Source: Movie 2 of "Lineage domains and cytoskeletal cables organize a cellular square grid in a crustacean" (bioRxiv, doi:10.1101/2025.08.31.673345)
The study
The authors use long-term multiview lightsheet and confocal microscopy, cell tracking, laser ablation and drug treatment to ask how cells of the early embryonic ectoderm become arranged into a tissue in this amphipod.

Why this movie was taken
It is part of the basic description of unperturbed development and shows the nuclear channel of Embryo 1; Movie 1 shows the membrane channel (Lyn-EGFP) of the same embryo. The embryo was injected at the 1-cell stage with mRNA for both reporters. Here H2A-mCherry marks nuclei (the main text once says H2B). The frames shown have inverted contrast: signal is dark on a light background. Single panel; each frame is a maximum intensity projection through half of the embryo, from fused views. The mounting agar contained 500 nm fluorescent beads. Frames are 10 min apart, covering about the first 2.5 days; the companion movie is said to begin at the 8-cell stage. The caption gives 319 frames, but this file has 282, so exact start and end times are unsure. No clock or scale bar is visible in the first and last frames; the view direction is not stated.

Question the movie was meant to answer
How do the number, size and position of nuclei change over this period of development?

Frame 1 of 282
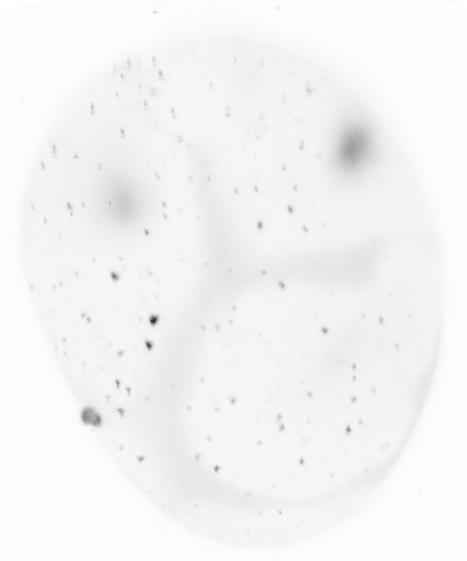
The system is the early *Parhyale* embryo, a yolky egg that cleaves completely into separate cells. Other work shows that the third division gives four macromeres and four micromeres, each already largely committed to one germ layer or the germline; three macromeres make most of the ectoderm. Their descendants later leave the yolk behind, gather into a germ disc and, in the trunk, line up in an ordered grid. H2A-mCherry joins chromatin as it is translated from the injected mRNA, so this channel will report when nuclei divide, how they shrink as cytoplasm is partitioned, and where they travel.

At the start, the embryo is still a few huge blastomeres, consistent with the reported 8-cell stage, although this half-embryo projection cannot confirm the count. Faint broad bands mark the boundaries where three large cells meet. Two of these cells show a single diffuse nuclear signal, one much stronger than the other. The third has no clear nucleus; it may lie deep in scattering yolk, be dividing, or contain little reporter. Histone labelling is weak and uneven, probably because translation has only recently begun or the mRNA was shared unequally. The many sharp specks are most likely agar beads, not nuclei, and the compact clump at the embryo's edge remains unidentified.

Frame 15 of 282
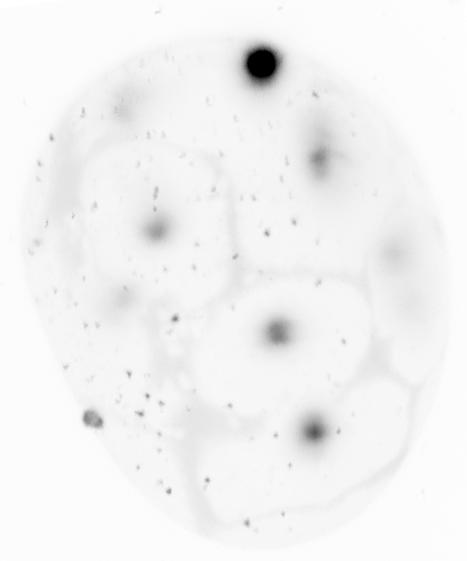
The blastomeres are cleaving without growing, so each division splits the existing yolk and cytoplasm between smaller cells. The large cell that had no clear nucleus at first shows one within about 20 min, so it was not anucleate; the nucleus probably rose toward the surface or re-formed after mitosis. Its chromatin later becomes faint and irregular, and about half an hour afterward two nuclei lie on either side of a new boundary. Its neighbour seems to follow slightly later, its nucleus blurring before smaller, separate signals appear, so cleavage is not perfectly synchronous. The nucleus near the upper pole stretches and fades at the end, probably in mitosis.

At that pole another nucleus appears, elongated at first, then round and intensely labelled. It stays single while others divide, suggesting a later cycle. Its brightness probably reflects a larger mRNA share, superficial position or both; lineage cannot be assigned. Labelling in several other nuclei also strengthens, consistent with continued H2A-mCherry translation.

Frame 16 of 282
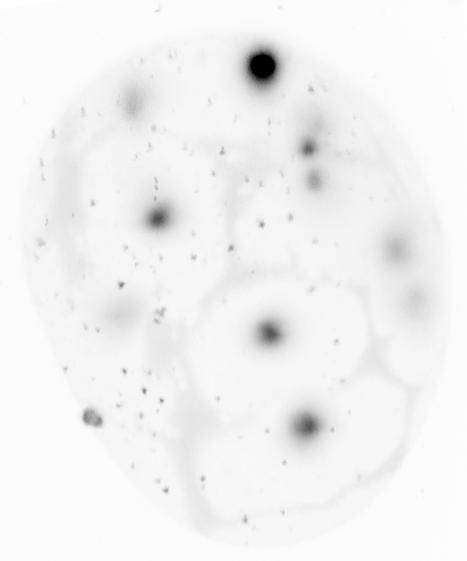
The cell near the upper pole has separated its chromosomes, which supports the earlier reading of its stretched, fading nucleus as mitosis. Where one elongated signal lay 10 min ago, two small H2A-mCherry masses now sit close together, probably late-anaphase chromosomes or newly forming daughter nuclei. One is compact and the other more diffuse, so they may lie at different depths. A faint band extends from this region and could be the new cleavage boundary, but the membrane channel would be needed to confirm it.

Nuclei in several cells elsewhere, including the large cell beside it, become darker and better defined without dividing. This fits interphase nuclei rebuilding after mitosis and taking up histone reporter, although rising toward the surface would give the same result. The intensely labelled polar nucleus remains round and single, so it has still not joined this round of divisions, further evidence that the blastomeres' cycles are staggered.

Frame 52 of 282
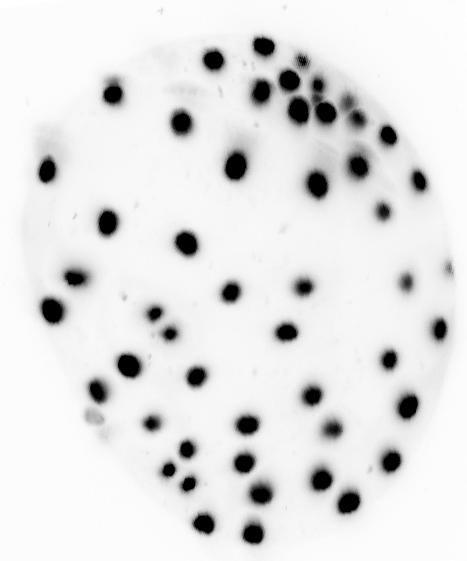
The blastomeres keep cleaving, taking the visible nuclei from about ten to roughly fifty in six hours. That is a little over two doublings, or some 2.5 h per cycle, though the estimate is rough because nuclei also come into view from deeper yolk. The intensely labelled polar cell lags far behind. It divides once, about 40 min into this interval, into two equally intense daughters, and these stay undivided for some 4.5 h, until one splits and the other follows. The next cell, which divided earlier, gives an equally bright daughter that divides again within 3 h, so strong labelling here is not unique to the polar lineage. In *Parhyale* the germline micromere is known to divide later than its neighbours [PMC3878990], so the polar cell could be of that lineage, though nothing here marks it.

Division elsewhere is staggered too: small, close pairs, probably recent sisters, lie beside larger interphase nuclei. H2A-mCherry has become strong almost everywhere, as expected from continued translation and movement toward the surface; saturation limits size comparisons.

Spacing is becoming uneven. Most nuclei remain well separated, presumably each in a still yolk-rich cell, but a tight cluster has formed near the upper pole. Local division clearly contributes, with close pairs there earlier; cells may also be converging, perhaps as the start of the gastrulation rosette described in *Parhyale*. Tracking would be needed to distinguish these.

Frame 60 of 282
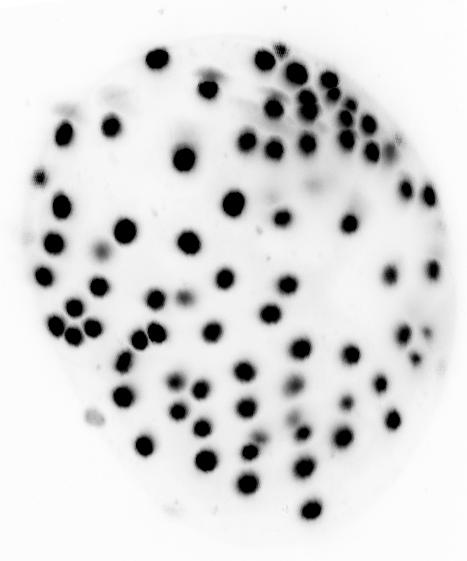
The embryo is still cleaving in a staggered way, but its cells are now clearly moving too. Visible nuclei rise from about fifty to roughly seventy-five in 80 min, matching the earlier estimate of about 2.5 h per doubling. Large nuclei along one margin condense and split, leaving a compact group of four and a close pair nearby, whereas four large nuclei midway between there and the polar cluster never divide.

Nuclei at the lower pole travel inward, leaving that margin sparse, while several near the upper pole move the opposite way. Opposed motion is hard to explain by rotation, so cells are probably starting to converge toward a future germ disc.

The polar cluster grows by division, arrival or both. Beside it, one nucleus fades and another leaves a sharp nucleus with faint signals nearby. These cells or daughters may be sinking in early gastrulation, but mitotic chromatin or deeper yolk also dims H2A-mCherry, so internalization is unproven.

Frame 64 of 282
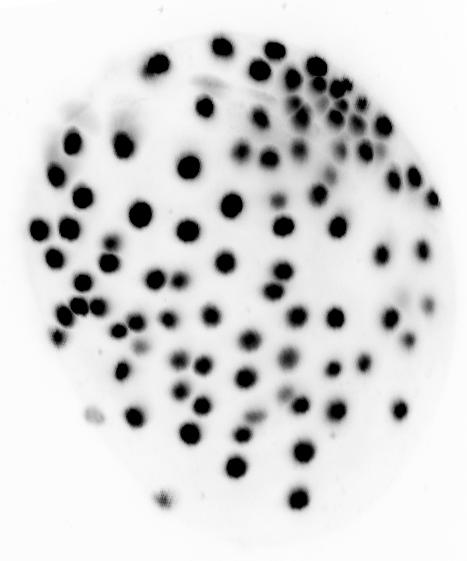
The embryo's surface cells keep converging from opposite sides: over 40 min, nuclei near the lower pole move inward while those beside the polar cluster move the other way. Nuclei also come into view around the margin, so some of the rise from about 75 to roughly 90 is arrival, not division. Some neighbours draw closer without dividing, as expected if their cells are gathering toward a future germ disc.

Division now looks secondary. One elongated nucleus near the compact group of four splits within about 10 min; one daughter stays sharp while the other becomes diffuse, probably because it re-formed deeper. The four large nuclei still do not divide.

Beside the polar cluster, faint signals resolve into about three nuclei, one now sharp. That weakens my sinking interpretation: the fading there was at least partly mitosis or temporary depth. However, several nuclei along the cluster's inner edge dim together, making them new candidates for internalization. Depth data or the membrane channel would be needed to confirm it.

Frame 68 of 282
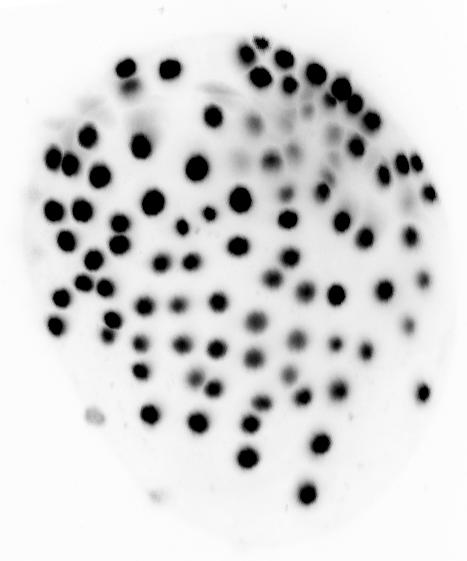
The embryo's polar cluster now looks like a site of internalization, which strengthens gastrulation as the explanation. Over 40 min, roughly ten H2A-mCherry nuclei along its inner side fade and blur step by step without condensing or splitting, unlike the earlier temporary dimming from mitosis. Nuclei on both sides stay sharp, so rotation or general reporter loss is unlikely; these cells are probably sinking beneath the surface. Brighter neighbours along the outer edge and flank close in, and cells from the opposite side also shift toward the cluster. In *Parhyale*, ectodermal precursors are known to cover internalizing mesoderm and germline precursors, but these lineages are not identified here.

One of the four large, previously undividing nuclei enters mitosis: it elongates, narrows into a dense, plate-like mass, and is two small, separated nuclei 20 min later. The other three stay large and round, so that group was in a long interphase, not permanently arrested. Another division occurs near the compact group.

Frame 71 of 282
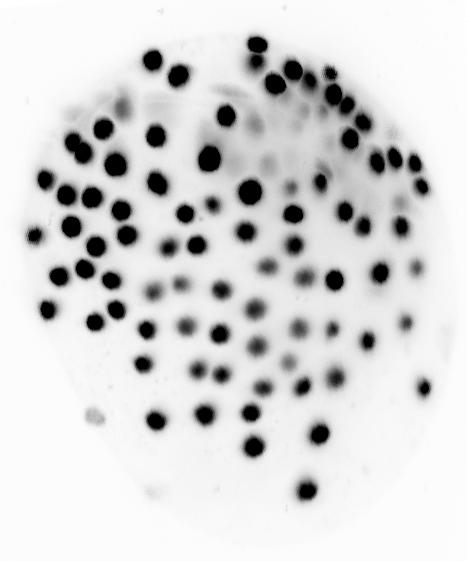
The embryo's surface cells keep converging on the internalization site while the cells inside it sink further. Over 30 min, H2A-mCherry nuclei there dim again without condensing. Those above move inward and downward, those on the opposite flank move back toward the site, and lower or more distant cells advance upward. These inward paths from different sides support gastrulation rather than rotation. Two nuclei emerge at the far margin, so cells are also arriving from the hidden half.

Division contributes little here. The recently divided large cell's daughter nuclei swell as their chromatin decondenses, then one blurs, probably by moving deeper. A neighbouring large nucleus shrinks and becomes oval, possibly entering mitosis, while the other two stay large and round. One outer nucleus by the site gives way to two smaller signals, a probable division.

Several nuclei in the middle of the sheet also dim; being well away from the site, they may simply lie deeper, not be gastrulating.

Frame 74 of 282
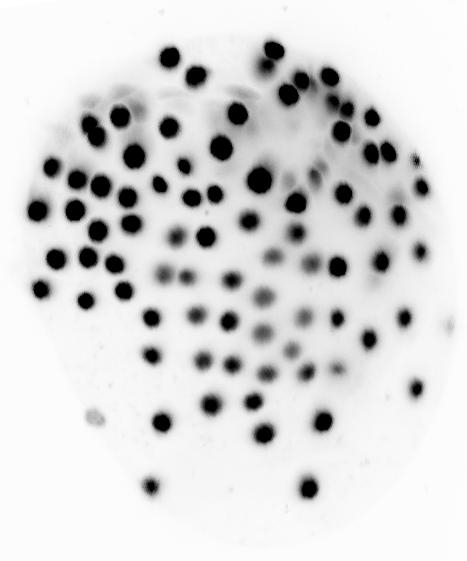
The second of the four large nuclei has now divided, confirming that its shrinkage and oval shape marked entry into mitosis. Its chromatin packs into a narrow plate within 10 min, and 10 min later two dense masses lie apart, at right angles to the plate as a metaphase spindle predicts; they remain small, consistent with incomplete decondensation. The other two stay large, so this group is dividing one by one. The daughters of its first division are both sharp again, so the blurring I read as one moving deeper was temporary.

Gastrulation also advances. Most faint H2A-mCherry nuclei in the site have nearly vanished, consistent with further sinking. Several nuclei along its outer edge and one on its inner flank now dim, perhaps following them, while cells above and on both flanks shift inward. Mid-sheet cells move up together but dim unevenly, and one sharpens, so that dimming does not indicate internalization. Another nucleus emerges at the lower margin.

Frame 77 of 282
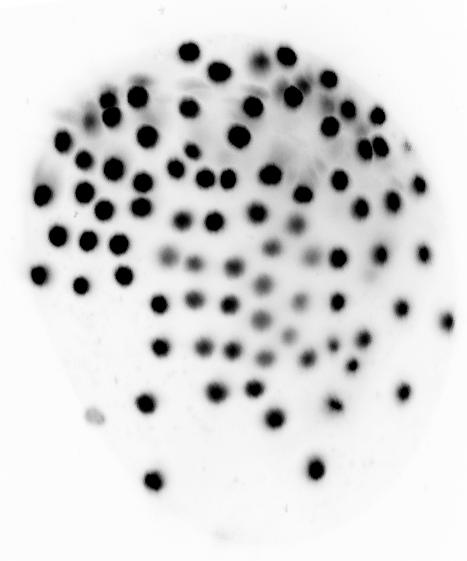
Gastrulation continues, with surface cells closing over the internalization site. Over 30 min, nuclei on both flanks approach each other and those below advance toward it, narrowing the uncovered gap by roughly a quarter, while the faint H2A-mCherry nuclei inside nearly disappear. Several outer-edge nuclei also blur, supporting the suggestion that more cells are following inward. One seems to divide first: two small signals replace it, then both dim, so division and sinking may overlap.

Divisions remain scattered. A small nucleus low in the sheet elongates, then separates into two within 20 min. Nearby, a large round nucleus becomes faint and irregular, then small and compact, indicating mitosis without resolved daughters yet. Among the original four large nuclei, the daughters of the second division swell as chromatin decondenses. A third, bordering the site, abruptly shrinks and flattens, probably entering mitosis, while the fourth stays large.

Nuclei sharpen at two opposite margins, consistent with continued arrival from the hidden half.

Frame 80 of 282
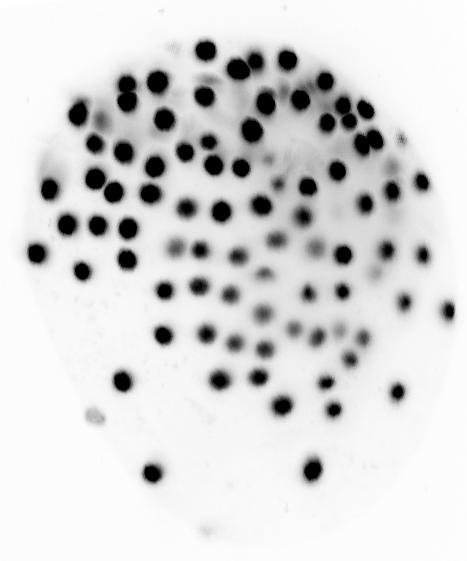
The embryo's surface cells keep closing over the internalization site. Over 30 min the gap between its flanks narrows by roughly another sixth: cells on the far flank sweep inward and upward, while those opposite shift less, back toward them. The two lowest nuclei barely move, so this is cell movement rather than whole-embryo rotation.

Among the four large nuclei, the third completes chromosome separation at the site's border. Its chromatin forms a dense plate, then two small masses lie apart across the plate. Both are faint, perhaps because they are deeper, so whether the daughters internalize remains open. The fourth stays large. Low in the sheet, the previously compact nucleus splits within 10 min and its daughters round up, confirming mitosis; a dim mid-sheet nucleus condenses into a narrow plate, probably metaphase.

Along the site's outer rim some blurred nuclei fade further, but two sharpen, so my reading of blurring there as inward movement does not hold for every cell.

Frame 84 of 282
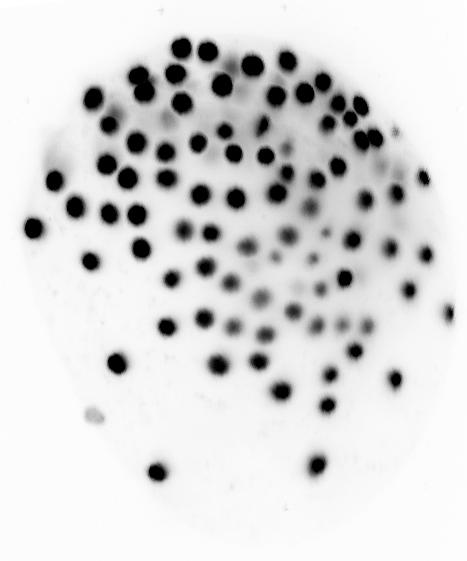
The surface cells continue to close over the internalization site, mostly from one side. Over 40 min, nuclei on the far flank advance inward and upward while the opposite flank barely moves, narrowing the gap at mid-height by about a quarter. At the upper margin, a large nucleus crosses over a smaller, dimming one, which reappears behind it: the overlap expected if surface cells spread over deeper ones. Another nucleus arrives over that margin.

The third large cell's daughters have diverged: one grew intensely labelled within 20 min and probably stays superficial, while the other remains faint, so its depth is unresolved. A large nucleus at the site's border, probably the last of the original four, now shrinks into a narrow plate, entering mitosis.

Mid-sheet, three neighbouring cells divide. The earlier plate splits into two small masses, confirming metaphase; a second nucleus splits within 10 min; a third fades, forms a plate, then separates across it. Some mid-sheet dimming I attributed to depth was therefore probably preparation for mitosis.

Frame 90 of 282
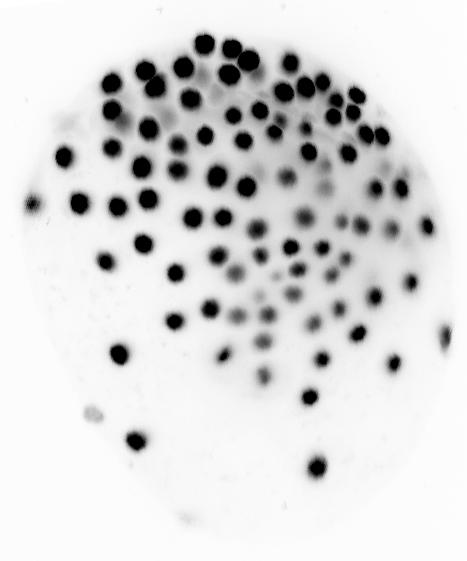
The embryo now combines spreading of surface cells with a local wave of division in the mid-sheet. The last of the original four large cells completes anaphase: its plate splits within 10 min, and one daughter becomes round and intensely labelled. The other fades, then reappears beside and partly behind a neighbour, suggesting greater depth, though not proving internalization.

In the mid-sheet, daughters of the earlier divisions swell and sharpen as chromatin decondenses, further evidence that dimming there often accompanied mitosis. Two neighbours follow: one splits directly, another forms a plate before separating. Lower down, one large nucleus has become narrow and another faint and irregular, probably both entering mitosis.

Cells on the upper flank keep moving toward the site. Near the upper margin, a sharp nucleus shifts past a faint one, supporting surface cells sliding over a deeper layer. One nucleus bordering the site dims over about 30 min without condensing; it may be sinking or preparing to divide.

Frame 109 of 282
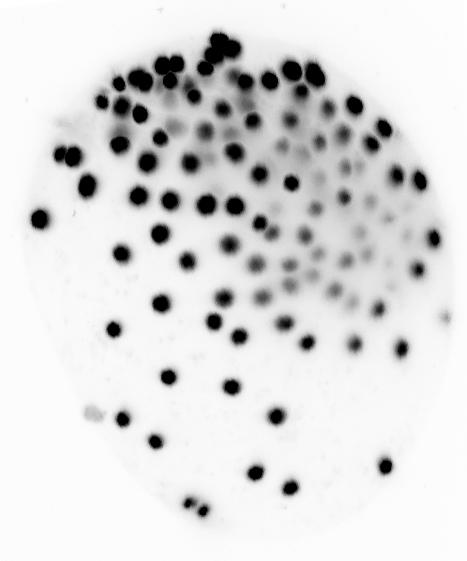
The embryo's sparse lower cells now go through a loosely synchronous division round, roughly doubling the nuclei there. Over about 90 to 130 min, three large nuclei flatten or elongate and then split. A fourth emerges from the hidden half early on and is a fresh pair by the end, so both division and arrival repopulate this region. Daughter nuclei stay smaller than their parents, as expected for cleavage without growth. The two suspected mitoses low in the sheet are confirmed within 30 min.

In the same window, cells beneath the upper margin give rise to a burst of small nuclei, which then swell and partly blur. Some probably lie deep, so gastrulating cells may keep dividing.

Several faint mid-sheet nuclei also divide, into still fainter daughters; reporter dilution and depth could both contribute, so fading alone is weak evidence for sinking. By contrast, large nuclei on the adjacent flank, including one close pair, remain undivided for over 3 h. Division timing is therefore becoming regional, perhaps by lineage, which needs tracking.

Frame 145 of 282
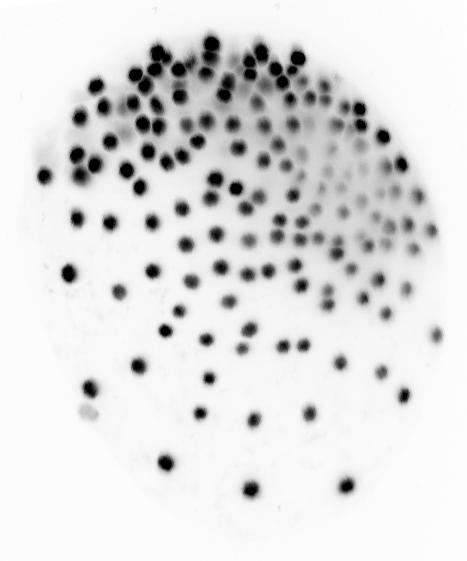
The late-dividing flank cells have finally entered mitosis, so their long interphase was a delay. Their large nuclei give way to rows of smaller, paired nuclei mainly 1 to 3 h into this interval, and the last large nucleus there is replaced by about 4 h. A large pair at the upper margin holds out similarly long. Because these divisions catch up with the mid-sheet, nuclear size now looks much more uniform.

Across the half-embryo, visible nuclei rise only from roughly 105 to 150 in 6 h, well short of the earlier 2.5 h doubling. Cell cycles have probably lengthened, although cells sinking or leaving view would also lower the count.

A density gradient is forming: small, increasingly evenly spaced nuclei toward the upper half, sparse larger ones below. From about 3 to 4.5 h, the upper sheet and late-dividing flank shift toward the upper pole by some 7% of the egg's length, while cells below hold still or drift the other way. This parting fits a condensing germ disc, which is known to gather at the anterior pole after the rosette forms [PMC3878990]. The lower half does not empty: it keeps 20 to 25 visible nuclei, gains close pairs in the last 2 h, and its lowest cells drift outward, not into the disc. Sharp nuclei now overlie blurred ones near the upper margin, supporting a surface layer covering internalized cells.

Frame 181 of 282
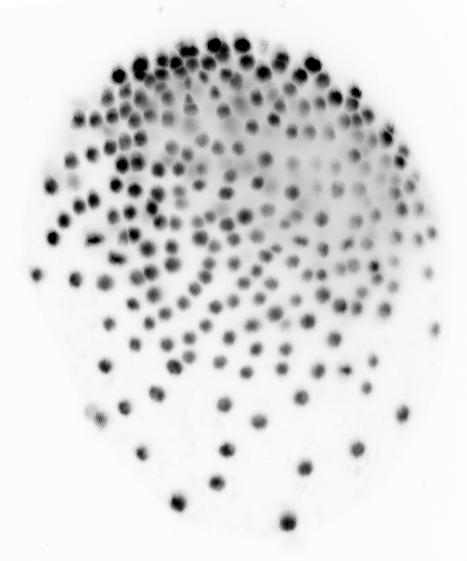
The embryo's upper and middle cells pass through another staggered division round, raising visible nuclei from about 150 to roughly 240 in 6 h. Gain is slow in the first 3 h, with divisions mostly beneath the upper margin. Mid-sheet chromatin plates then appear, followed over the last 2 h by small pairs and new plates on the late-dividing flank, so that flank still lags behind its neighbours. Daughter nuclei are smaller, as cleavage without growth predicts, while only a few of the sparse lower cells divide and most stay large; they may be extraembryonic.

The sheet also moves, but not as one piece. In the first 2 h the lower nuclei travel away from the dense region by up to about 8% of the egg's length, one passing over the lower margin, while the middle of the upper sheet barely moves. The late-dividing flank then streams toward the lower half for about 4 h, by roughly a tenth of the egg's length, as cells on the opposite flank drift sideways or stay put. Simple tilting of the whole embryo would not move neighbouring regions so differently, so cells are probably flowing within the sheet.

Nuclear density in the mid-sheet rises by about half and its lower edge advances, through division and this flow, so the dense region stands out more clearly as a probable germ disc. Short curved rows of nuclei appear mid-sheet, but recent sister pairs could produce these, so they are not yet evidence of the grid.

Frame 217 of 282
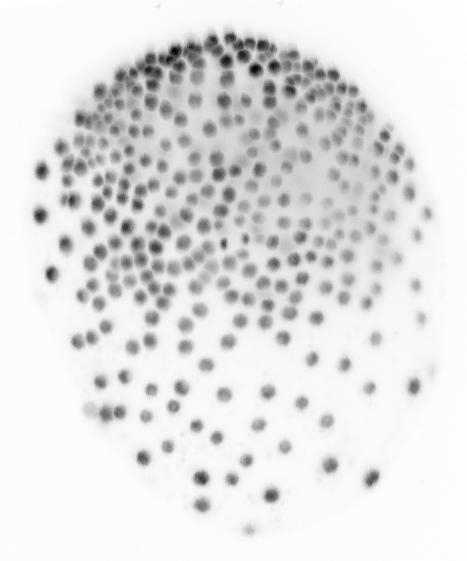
The embryo's dense cell region is probably condensing into a germ disc, its edge drawing away from the lower cells. The edge first creeps outward for about an hour, then retreats by roughly a tenth of the egg's length and sharpens, and the band just beneath loses about a quarter of its nuclei although cells there divide. From about 1.5 h on, the upper part of the sheet shifts steadily toward the upper pole. The lowest cells at first drift the opposite way and later follow only slightly, so tilting alone is a poor explanation.

The lower cells divide one after another: small clusters appear within the first hour and about 3 h in, then two more nuclei condense near 5 h. Together with cells drifting in from above, this raises their number by more than half. They are therefore still cycling, which weakens the extraembryonic guess without excluding it.

Visible nuclei rise from about 240 to around 300. The large, intensely labelled cells along the upper margin give way to smaller nuclei by 3 to 4 h, and H2A-mCherry becomes weaker and more even, probably because division dilutes it while the injected mRNA decays. Short rows persist, but no regular grid is evident.

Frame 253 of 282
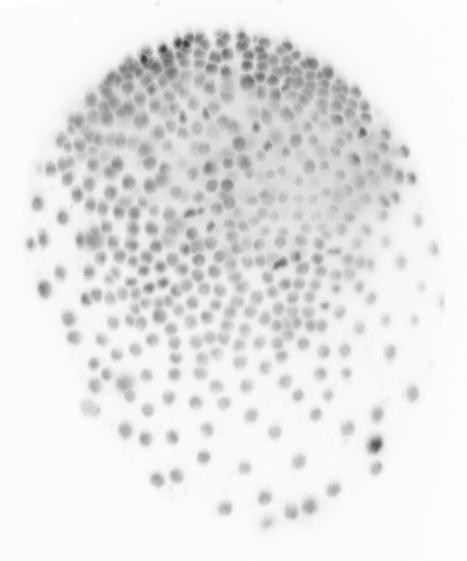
The embryo's surface sheet is growing by division while its spacing becomes finer and more even. Visible nuclei rise from about 300 to very roughly 420 in 6 h, less than one doubling. Division on the late-dividing flank is again staggered: several neighbours condense together about 3 h in and give smaller nuclei, while larger nuclei nearer the disc edge remain undivided for another 1 to 2 h. H2A-mCherry weakens further.

The dense region's lower edge no longer retreats. Mainly between about 1.5 and 4.5 h it advances by more than a tenth of the egg's length, so the condensation reading does not hold for this interval. The upper half of the sheet barely moves meanwhile, whereas cells in the lower middle travel up to about 15% of the egg's length toward the lower pole. Motion that increases down the sheet means the sheet is stretching, which whole-embryo tilt would not produce. Division feeds the same region: condensed chromatin and small nuclei appear near the edge, and the lower half's visible nuclei nearly double in under 3 h, some of them arriving with the flow.

A few large, diffuse nuclei appear behind the sharp surface nuclei, probably deeper cells of unknown lineage. Short curved rows are clearer, but they do not yet form a continuous grid.

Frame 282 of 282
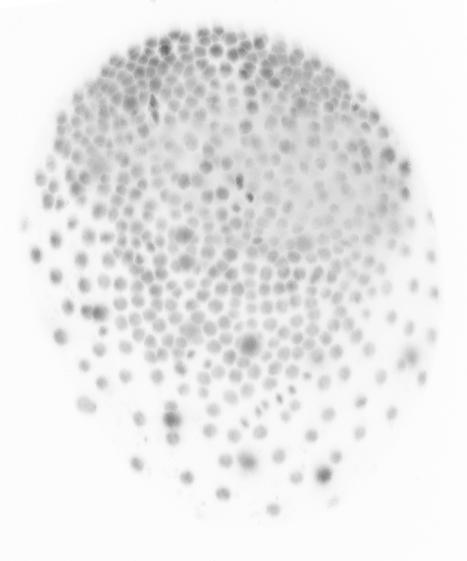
The embryo's dense sheet is being reshaped, with division adding only modestly to its cells over about 5 h. On the late-dividing flank its margin draws inward, leaving a sharper step to the sparse outer cells, while its lower edge first tightens and then advances by about a tenth of the egg's length. Germ-disc narrowing and lengthening could explain part of this. In the last 40 to 50 min, however, nuclei from the upper sheet to the lower pole all slide the same way at similar speed while the debris fixed at the egg's edge stays put. A good part of the late advance is therefore movement of the whole cell layer within the egg, not growth of the disc.

Nuclear size and spacing become more even as staggered mitoses continue. About 2 h in, mid-sheet nuclei condense, and at the end small condensed pairs line the lower edge as fresh daughters, so division also helps advance it. Short transverse rows catch the eye mid-sheet, but neighbours show no consistent square arrangement, so grid order is not established.

Large, blurred, intensely labelled nuclei become more numerous beneath the sheet and among the lower cells, changing position between neighbouring surface nuclei. They are probably motile internal cells; strong H2A-mCherry suggests fewer divisions. They could be yolk-associated or mesodermal, but this channel cannot tell.

